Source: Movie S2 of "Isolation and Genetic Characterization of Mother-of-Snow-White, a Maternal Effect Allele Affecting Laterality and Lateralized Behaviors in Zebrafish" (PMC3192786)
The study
The authors study a zebrafish genetic variant, msw, isolated from a line selected by a behavioural test, and examine left-right development in the offspring of females of different msw genotypes. One step they examine is Kupffer's vesicle, a transient fluid-filled structure with beating cilia at the tail end of the notochord.

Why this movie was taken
It is the wild-type control for the bead test of fluid movement. Fluorescent beads (0.5 µm) were injected into Kupffer's vesicle of a live, dechorionated embryo at about the 10-somite stage, mounted in agarose with the vesicle facing up. Bright spots report beads; they are tracers, not a marker of any cell or gene. Dorsal view, single panel, greyscale, fluorescence microscope, 40x water-immersion lens. No labels, scale bar or clock; frame interval and orientation of the body axes in the frame are not stated. The companion movie's genotype is given inconsistently in the paper; this one is captioned wild type.

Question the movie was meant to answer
Do beads inside Kupffer's vesicle of a wild-type embryo move, and if so, in what pattern?

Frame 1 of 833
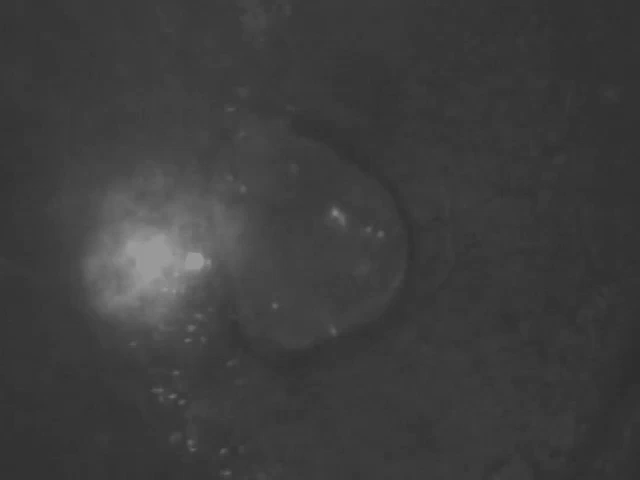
Kupffer's vesicle is the zebrafish left-right organizer: a closed epithelial sac at the tail end of the notochord, built from descendants of the dorsal forerunner cells. From other work, most of its lining cells carry one motile cilium that rotates at tens of beats per second. Tilted cilia, packed more densely in the anterior-dorsal part, drive a circulation that is typically counterclockwise in dorsal view. The lining senses this flow, and dand5 falls on the left, freeing Nodal (southpaw) to act in the left lateral plate mesoderm.

Here the vesicle is already inflated at about 10 somites, with a smooth, rounded wall enclosing a broad dark lumen, as expected when fluid pressure holds the epithelium open. A handful of beads lie within its outline, some in the interior and one against the wall. The intense mass beside it is probably a bead deposit left by the injection, and the scattered beads beyond the wall probably sit in or on surrounding tissue, where they can serve as a stationary reference.

Cilia are not visible, so the beads must report their work: steady shared circulation would indicate ciliary flow, whereas random jitter would suggest Brownian motion alone. A single frame cannot yet distinguish these.

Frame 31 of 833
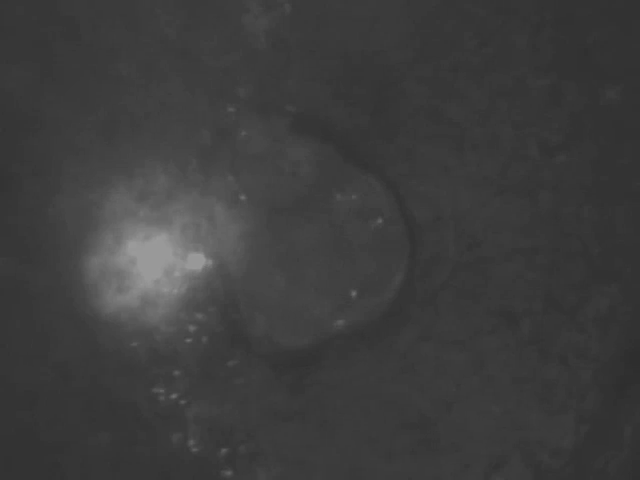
Fluid in Kupffer's vesicle is circulating counterclockwise in this dorsal view, provided the movie was not mirrored. Beads in different parts of the lumen share one sense of rotation: one sinks quickly on the injection side of the lower lumen, then slows and blurs as it turns toward the far side; others climb that far side; and the bright clump curves back across the top with one bead of the neighbouring pair, while the pair's other bead keeps climbing the far wall. Beads outside the vesicle hardly move, so the embryo is not drifting.

Such coordinated, directed travel argues against Brownian motion alone and fits a vortex driven by rotating cilia, although the cilia remain unseen. Leftover injection flow is less likely but needs persistence to exclude. The clump blurs and fades as it travels, probably because it leaves the focal plane, hinting at a path that is not flat. The bead at the wall only creeps, perhaps because it is tethered to the lining or sits in slow fluid there. Without a frame interval or scale, the flow speed is unknown.

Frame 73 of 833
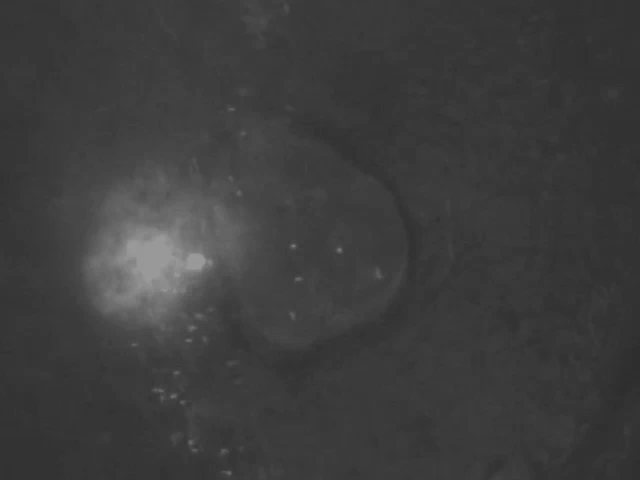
The vesicle keeps its fluid turning counterclockwise, but the flow is uneven. One bead crosses the lower lumen and speeds up along the way, two climb the far wall opposite the injection mass, and the pair rises along the upper wall and disappears. A bead near the middle of the lumen barely moves once it comes into view, while its neighbours creep around it in the same sense, so it probably lies near the vortex axis. Speed does not simply rise toward the wall: a bead beside the lower wall stays almost still, perhaps held by drag or contact with the lining.

Several beads come into focus mid-lumen as others fade at the edge, so fluid probably also moves between depths, though sinking or diffusion could contribute.

My earlier caution about injection momentum was too generous: in so small a space, viscosity would stop it within milliseconds. Sustained circulation needs continuous driving, most plausibly by the unseen cilia.

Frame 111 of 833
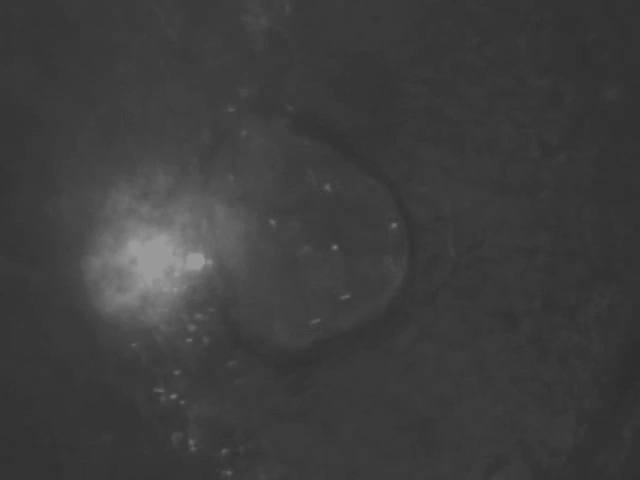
Kupffer's vesicle keeps up the same counterclockwise circulation, and its route now looks repeatable. One bead travels along the lower wall and turns up toward the far side, and a second follows nearly the same path behind it. Another bead climbs the far wall, while a more central one rises and bends back across the upper lumen. Successive beads on one route suggest a standing vortex, as expected if many cilia drive the fluid continuously.

Two mid-lumen beads on the injection side only creep before blurring, so the slow core probably lies toward that side. Cilia spread unevenly over the lining could displace it, but so could the vesicle's shape. The descending return stream beside the injection mass is not clear here; glare or depth may hide it.

The bead I called nearly still at the lower wall had faded in place, and the beads now swept along come from behind it, on the injection side. So it stays undecided whether that bead was held by the lining or only sat in slow fluid. With body axes unstated, the stronger flow cannot be assigned to left or right.

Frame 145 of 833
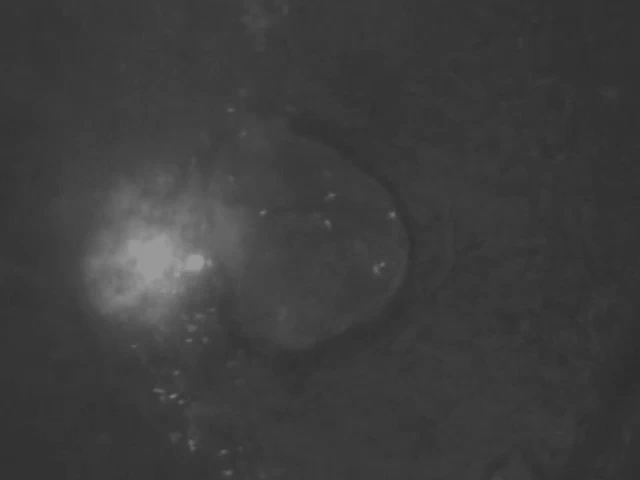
Kupffer's vesicle is still driving the same counterclockwise circulation, and its fluid moves at quite different speeds from place to place. The central bead climbs steadily and begins to bend back over the upper lumen, replacing an earlier bead that rose ahead of it and faded. The lower-lumen bead travels toward the far side and slows as it turns upward. A bead hugging that far wall covers only about a quarter of the distance, so fluid there is probably slowed by drag at the lining, although beads at other depths may feel different flow.

On the injection side, a bead merely creeps upward and toward the injection mass. If it follows the same vortex, the axis probably lies below it and still nearer that side, which refines the earlier estimate.

Several beads sharpen or vanish partway along their paths, again suggesting movement in depth. The beads outside stay put, so this motion belongs to the vesicle's fluid.

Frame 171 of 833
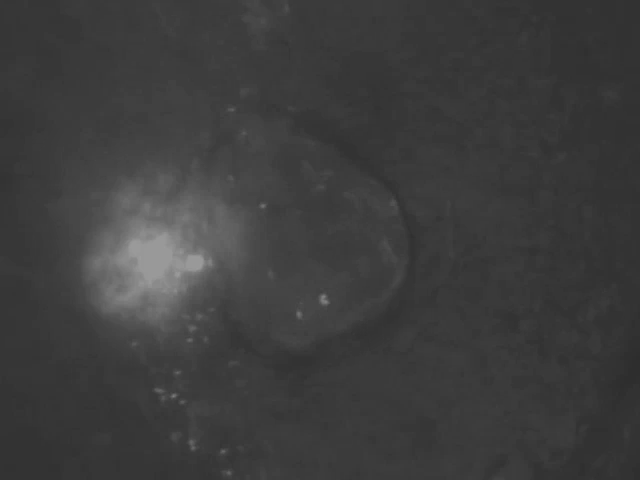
Kupffer's vesicle keeps its counterclockwise vortex running, and the beads now hint that the circulation is tilted in depth. In the lower lumen, a blurred bead or small cluster sharpens as it travels toward the far side and begins to rise, with a second bead coming into view behind it on a similar route. Meanwhile, the two central beads climb, curve back toward the injection side and fade, and the pair nearing the far wall slows and blurs. The outside beads stay sharp, so refocusing is unlikely; fluid probably changes depth around each circuit.

The far-wall bead again only creeps, consistent with drag near the lining. On the injection side, one bead inches upward while a fainter one below it seems to drift slightly downward. This could mark the slow core, but the beads may lie at different depths, so my earlier placement of the axis there remains provisional. A strong descending stream is still not visible.

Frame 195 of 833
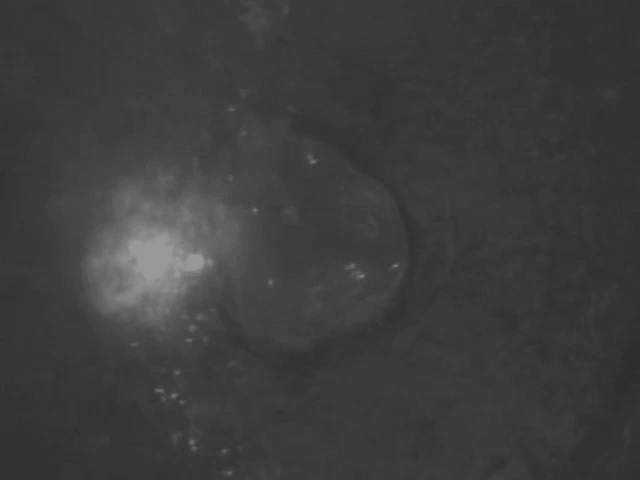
Kupffer's vesicle keeps its counterclockwise flow going, and its slow return side is now showing. On the injection side, the bead that had been inching upward turns toward the injection mass and starts down, while the lower one creeps downward and sharpens. Both fit a weak descending limb, so the vortex axis probably lies deeper in the lumen than these beads, not nearer the injection mass as I suggested.

The lower-lumen cluster travels much farther, toward the far side and upward. Its beads change arrangement as they go, probably because the clump tumbles or is stretched where neighbouring fluid layers move at different speeds; the bead trailing it blurs. Near the upper wall, another bead rises into focus, again consistent with movement in depth.

A bead newly sharp at the far wall does not climb; it edges outward and perhaps slightly backward. That suggests slow fluid near the lining, or a local eddy around cilia, but the shift is too small to decide.

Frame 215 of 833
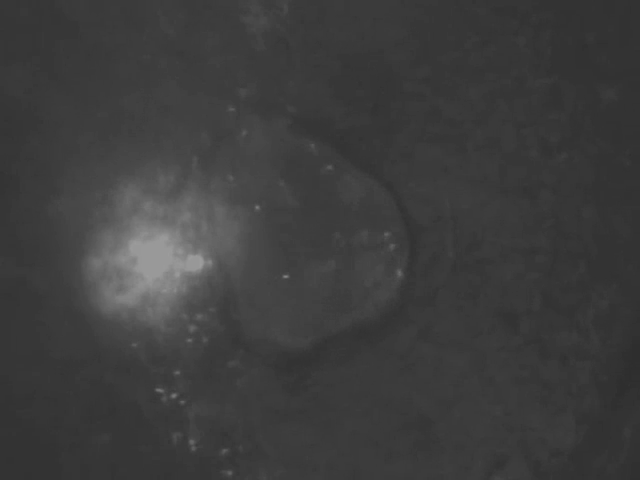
Kupffer's vesicle keeps its counterclockwise vortex, and the slow side now completes the loop's lower turn. The lower bead on the injection side stops descending and travels toward the far side, while a central bead rises, bends toward the injection side and fades. Together they place the axis above the first and on the injection side of the second, if their depths are similar. The upper bead there merely hovers, so my reading that it had started down was premature; it may sit near the axis or in slow fluid by the lining.

The clump breaks up: its leading beads cross to the far wall, turn upward and slow, while others lag and blur, as expected if neighbouring layers move at different speeds.

The far-wall bead keeps edging backward against the vortex, beside a wall that stays put. This strengthens the case for local reverse flow, perhaps from cilia's near-surface return strokes, though the unseen cilia leave this a guess.

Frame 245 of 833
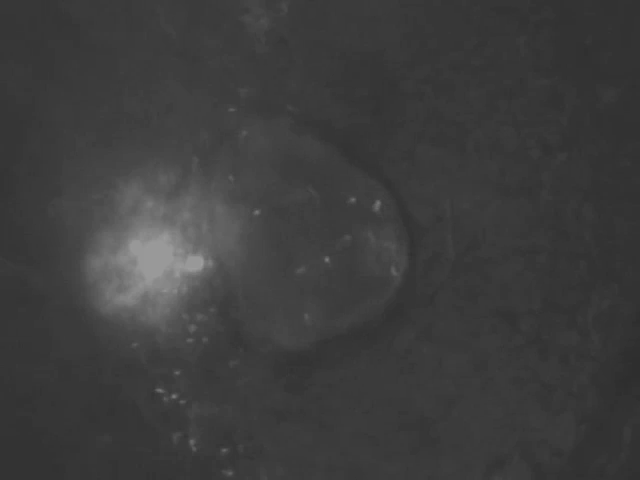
Kupffer's vesicle sustains its counterclockwise vortex, with fluid near the far wall outpacing fluid nearer the center. There two beads climb together and converge as the trailing one catches up, while a third rises beside them; all three curve toward the injection side. Beads at the upper wall move the same way, then fade, probably by changing depth.

Nearer the center, the bead that began crossing the lower lumen covers roughly half the pair's distance, then turns upward and blurs. Another sharpens ahead of it and climbs. A newly focused bead below moves faster toward the far side, consistent with a slow core and faster outer fluid, although depths may differ. The injection-side bead sinks only slightly, fitting a weak descending limb.

The far-wall bead no longer edges backward; it wobbles and shifts slightly inward. That weakens my case for steady reverse flow: it may be loosely attached or nudged by nearby, unseen cilia.

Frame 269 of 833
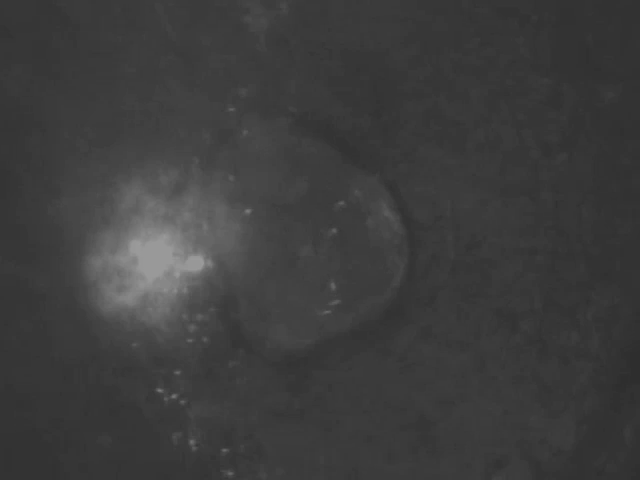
Kupffer's vesicle keeps its counterclockwise vortex, and the beads now suggest that its fluid moves fastest between the slow core and the wall. Of the beads climbing the far side, the inner one sweeps across the upper lumen toward the injection side before blurring. The pair closer to the lining covers only about two-thirds of its distance over the same period, then fades. Beads nearer the center climb more slowly still. This refines my earlier claim that speed rises toward the far wall: drag at the lining probably slows the outermost layer, unless the beads lie at different depths.

In the lower lumen, one bright spot resolves into two, one rising while the other lags and drifts toward the far side, and another bead follows in behind. On the injection side, the hovering bead now shifts toward the injection mass along a shallow arc, as expected at the top of a slow inner loop.

The far-wall bead inches upward with the flow and fades. If it left focus, firm attachment becomes less likely.

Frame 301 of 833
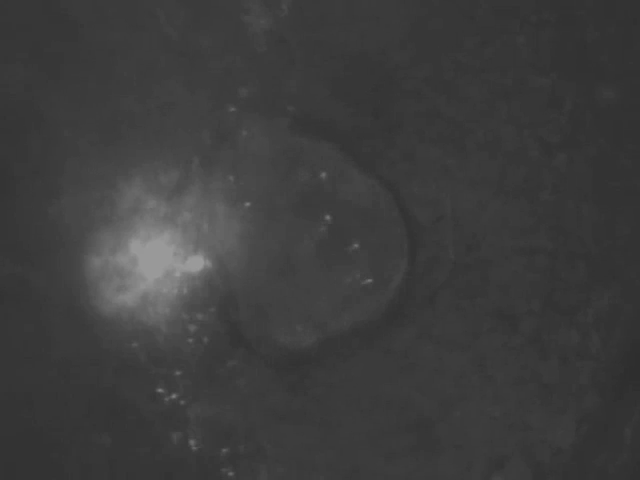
Kupffer's vesicle keeps its counterclockwise vortex, and a second bead now repeats the pattern of the one ahead: both accelerate as they enter the upper lumen and bend toward the injection side. The leader fades there, while the follower reaches nearly the same place still sharp. Beads leaving the lower lumen do the opposite, slowing as they approach the far side and turn upward. Faster and slower stretches on a shared route suggest that driving is uneven around the lining, probably from uneven ciliary density or tilt, although narrowing of the lumen or changes in depth could contribute.

A blurred bead seems to catch up with a sharp one low on the far side, which fits faster flow at another depth. Mid-lumen, another bead sharpens and climbs.

The injection-side bead creeps upward, then stalls, so my reading of it as rounding the top of a slow inner loop is not supported. It may sit in weak secondary flow or be hindered near the lining.

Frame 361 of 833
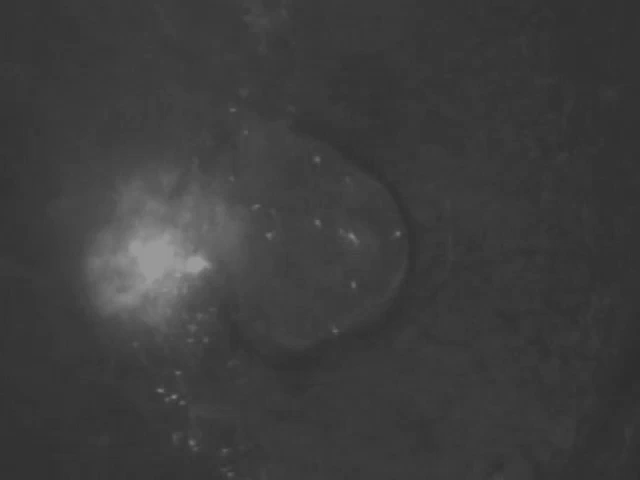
Kupffer's vesicle keeps its counterclockwise circulation, and fluid again speeds up on the same stretch of its path. Two beads climbing the far side and a third nearer the center all accelerate as they approach the upper lumen; the two then curve toward the injection side. The outer one blurs as it goes and the central one disappears, again probably by changing depth. Because several beads quicken in this region, uneven ciliary driving becomes more likely than a quirk of one path, although a narrowing lumen could still do this.

Against the far wall, a bead comes into focus and creeps upward, covering only about a quarter of its neighbor's distance. If it is the one that faded earlier, it is neither fixed nor caught in lasting reverse flow. A bead beside the lower wall also lags, consistent with drag at the lining.

The stalled injection-side bead shifts slightly inward, away from the injection mass, while one below it edges toward that mass. This fits weak local flow, but they may lie at different depths.

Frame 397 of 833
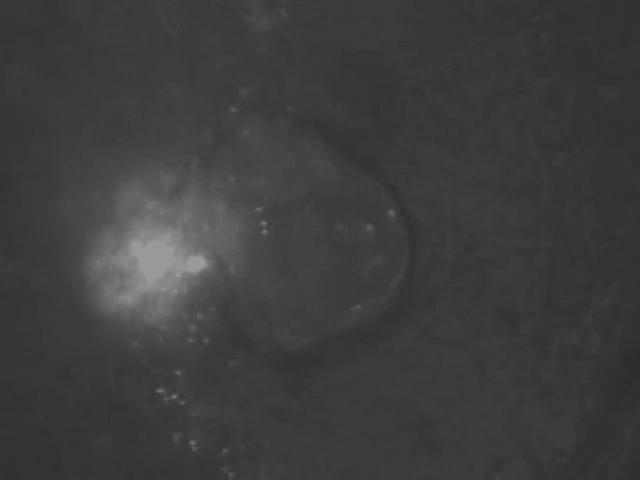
Kupffer's vesicle keeps its counterclockwise vortex, and a stronger return stream is now showing. Beside the injection mass, a faint, blurred bead descends steadily at a little over half the pace of a bead climbing the far side. That is much faster than the slow injection-side beads, so a faster descending limb was probably hidden by glare and lies closer to the lining than they do. The weak descent I described earlier would then belong to the inner flow.

Those slow beads hardly travel. One shifts slightly inward, and the spot below it resolves into two that inch toward the injection mass, perhaps by separating or by leaving each other's line of sight.

On the far side, the bead against the wall rises only about a third as far as its inner neighbor, and the lower-wall bead about half, again consistent with drag at the lining. The central bead accelerates upward, bending toward the injection side, while a clump spreads and blurs; both fade in the upper lumen, consistent with repeated movement in depth there.

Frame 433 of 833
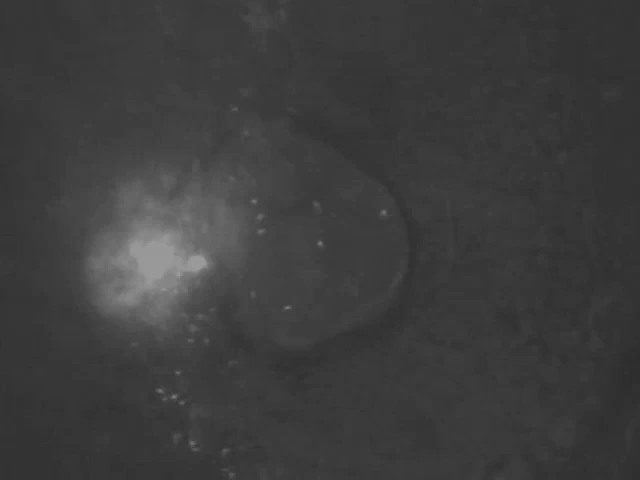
Kupffer's vesicle still drives its counterclockwise vortex, and its return stream is now clear. The faint bead beside the injection mass keeps descending, then turns along the lower lumen toward the far side at roughly three-quarters of the pace of a bead climbing that side. This supports a real descending limb, partly masked earlier by glare. Another bead comes into focus deeper in the lower lumen and also sinks, while central beads rise. If their depths are similar, the axis lies between them, near the middle.

The three slow injection-side beads do not fit that simple picture: the upper two creep upward, the lowest barely shifts, and their spacing widens. They probably sit at another depth, where a tilted axis or weak secondary flow carries them differently.

The lower-wall bead stalls before fading, and the far-wall bead rises slowly and fades, consistent with drag at the lining. Beads outside stay fixed.

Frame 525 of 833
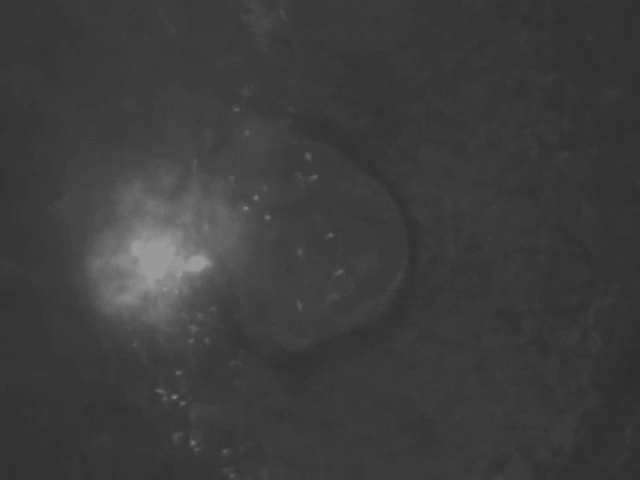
Kupffer's vesicle keeps its counterclockwise vortex, supplying rising beads in sequence: as one leaves through the upper lumen, others follow nearly the same route. The best-followed one starts slowly mid-lumen, quickens as it rises, then bends toward the injection side, further support for steady but uneven driving by the unseen cilia. A following spot resolves into two beads on the way up.

The return-stream bead runs down to the lower wall and catches up with the other sinking bead there, as expected where two descending paths feed one lower turn. One of them runs on toward the far side and blurs. Behind it, a blurred bead sharpens and turns up, then another follows; the first may be the lagging member of the pair, but identity is lost out of focus.

The slow injection-side group shows shear in the same sense: one bead drifts down toward the injection mass, then hovers, while its neighbor farther inside climbs past it. At that depth the axis probably lies near them, so my placement near the middle was too central; a tilted axis could reconcile both.

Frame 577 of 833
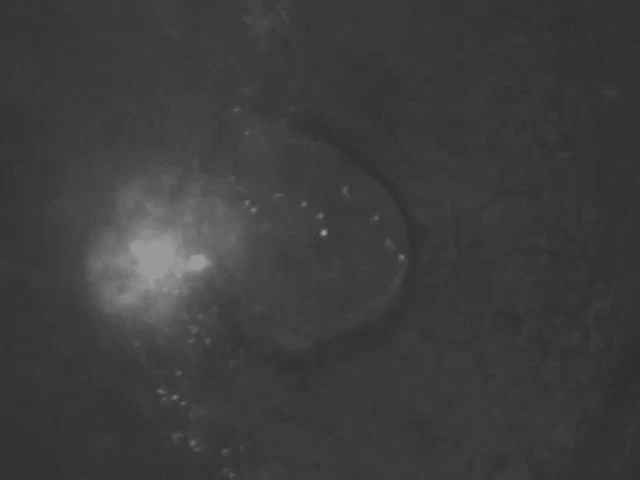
Kupffer's vesicle keeps its fluid circulating counterclockwise, and over the same stretch of time it carries beads away from the lower lumen faster than visible ones replace them. Several climb in loose file through the middle and far side, and the leader curves across the upper lumen and fades. The lower lumen is now almost empty in this focal plane, with only a faint, blurred bead low on the injection side, so returning beads probably travel at another depth.

Mid-lumen, a blurred streak sharpens into two beads as it rises, again fitting fluid that changes depth. A slow bead nearer the core appears to quicken late in its climb.

One bead drifts outward to the far wall and stalls while another climbs behind it, closer in. This second case of stalling supports drag or brief contact with the lining; a slight backward shift is too small to revive reverse flow.

In the slow injection-side group, the innermost bead climbs, the upper faint one drifts toward the injection mass, and another dips slightly. This fits a weak counterclockwise core there, though two beads overlap midway, making their identities uncertain.

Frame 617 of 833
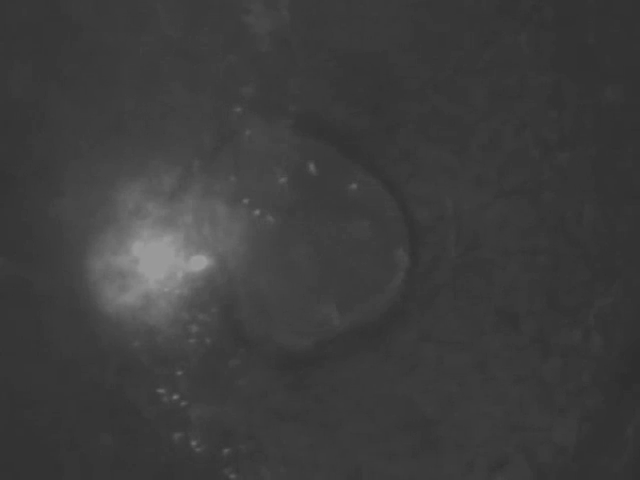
Kupffer's vesicle keeps its counterclockwise vortex, and one bead, or two in close succession, now traces the return limb directly: it comes into focus below the injection mass, sinks, turns along the lower wall and runs toward the far side before blurring. The lower lumen was therefore not cut off from the flow; returning beads probably pass in and out of the focal plane there.

This bead travels at least as fast as the bright bead climbing mid-lumen, although it skirts the lower wall. That limits my drag explanation: slow fluid does not line the whole edge in projection. Local ciliary driving, or a bead farther from the lining than it appears, could explain the difference. At the far wall, the stalled bead fades without advancing.

The bright bead gains speed as it rises and bends across the upper lumen, while one nearer the far wall covers only about two-thirds of its distance. Beads ahead spread and blur. Two injection-side beads barely move as a fainter one creeps up beside them, consistent with a slow core at their depth.

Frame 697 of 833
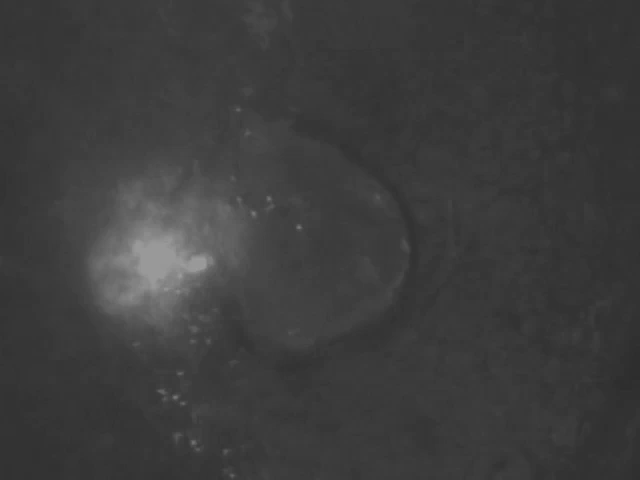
Kupffer's vesicle maintains its counterclockwise vortex, and two beads now bracket its inner loop. One sharpens low on the injection side, hesitates, then sinks and drifts toward the far side before slowing and blurring at the lower wall. Over the same stretch, a central bead climbs and bends toward the injection side, with another rising slowly behind it. If their depths are similar, the axis lies above the first bead and on the injection side of the second, supporting the off-center placement.

Faster fluid sweeps around the far side, carrying beads from the lower lumen up and back inward before they blur, although one identity is uncertain midway. Right beside them, a bead at the wall creeps upward only about a tenth to a fifth as far, again fitting drag or weak contact. If it is the earlier stalled bead, it had left focus rather than the wall.

The slow group crowds and separates without net travel, as expected near a core. The outside beads stay fixed, so continuing ciliary driving remains the best explanation.

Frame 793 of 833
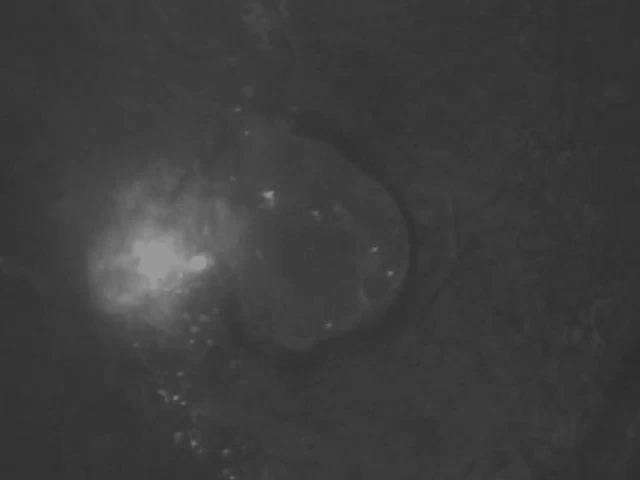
Kupffer's vesicle still drives its counterclockwise vortex late in the movie, passing beads along the lower and far sides while the inner fluid remains slow. One bead appears low on the injection side, sinks, then speeds up as it turns toward the far side. It blurs; a bead later seen farther along may be the same one.

Two beads emerge together in the lower far lumen and climb, spreading apart. The inner keeps climbing, but the outer smears toward the wall and is lost. Soon afterward a bead sharpens against the far wall, too far ahead to be clearly the same one, and slips backward against the vortex by about half the distance the inner one climbs. Backward slipping occurred at nearly the same place before, which strengthens the case for local reverse flow beside the lining; in other work, fluid between the cilia tips and the wall moves chaotically [PMC4980428]. Earlier in this stretch, a bead against the wall crept upward before fading, so the reversal is neither uniform nor constant.

The slow injection-side group thins out, so it was not a trapped set as its lack of net travel suggested. One bead hovers and finally brightens, probably as another overlaps it or a clump comes into focus. Below, a fainter bead sinks slowly and edges inward, consistent with weak circulation near the core.

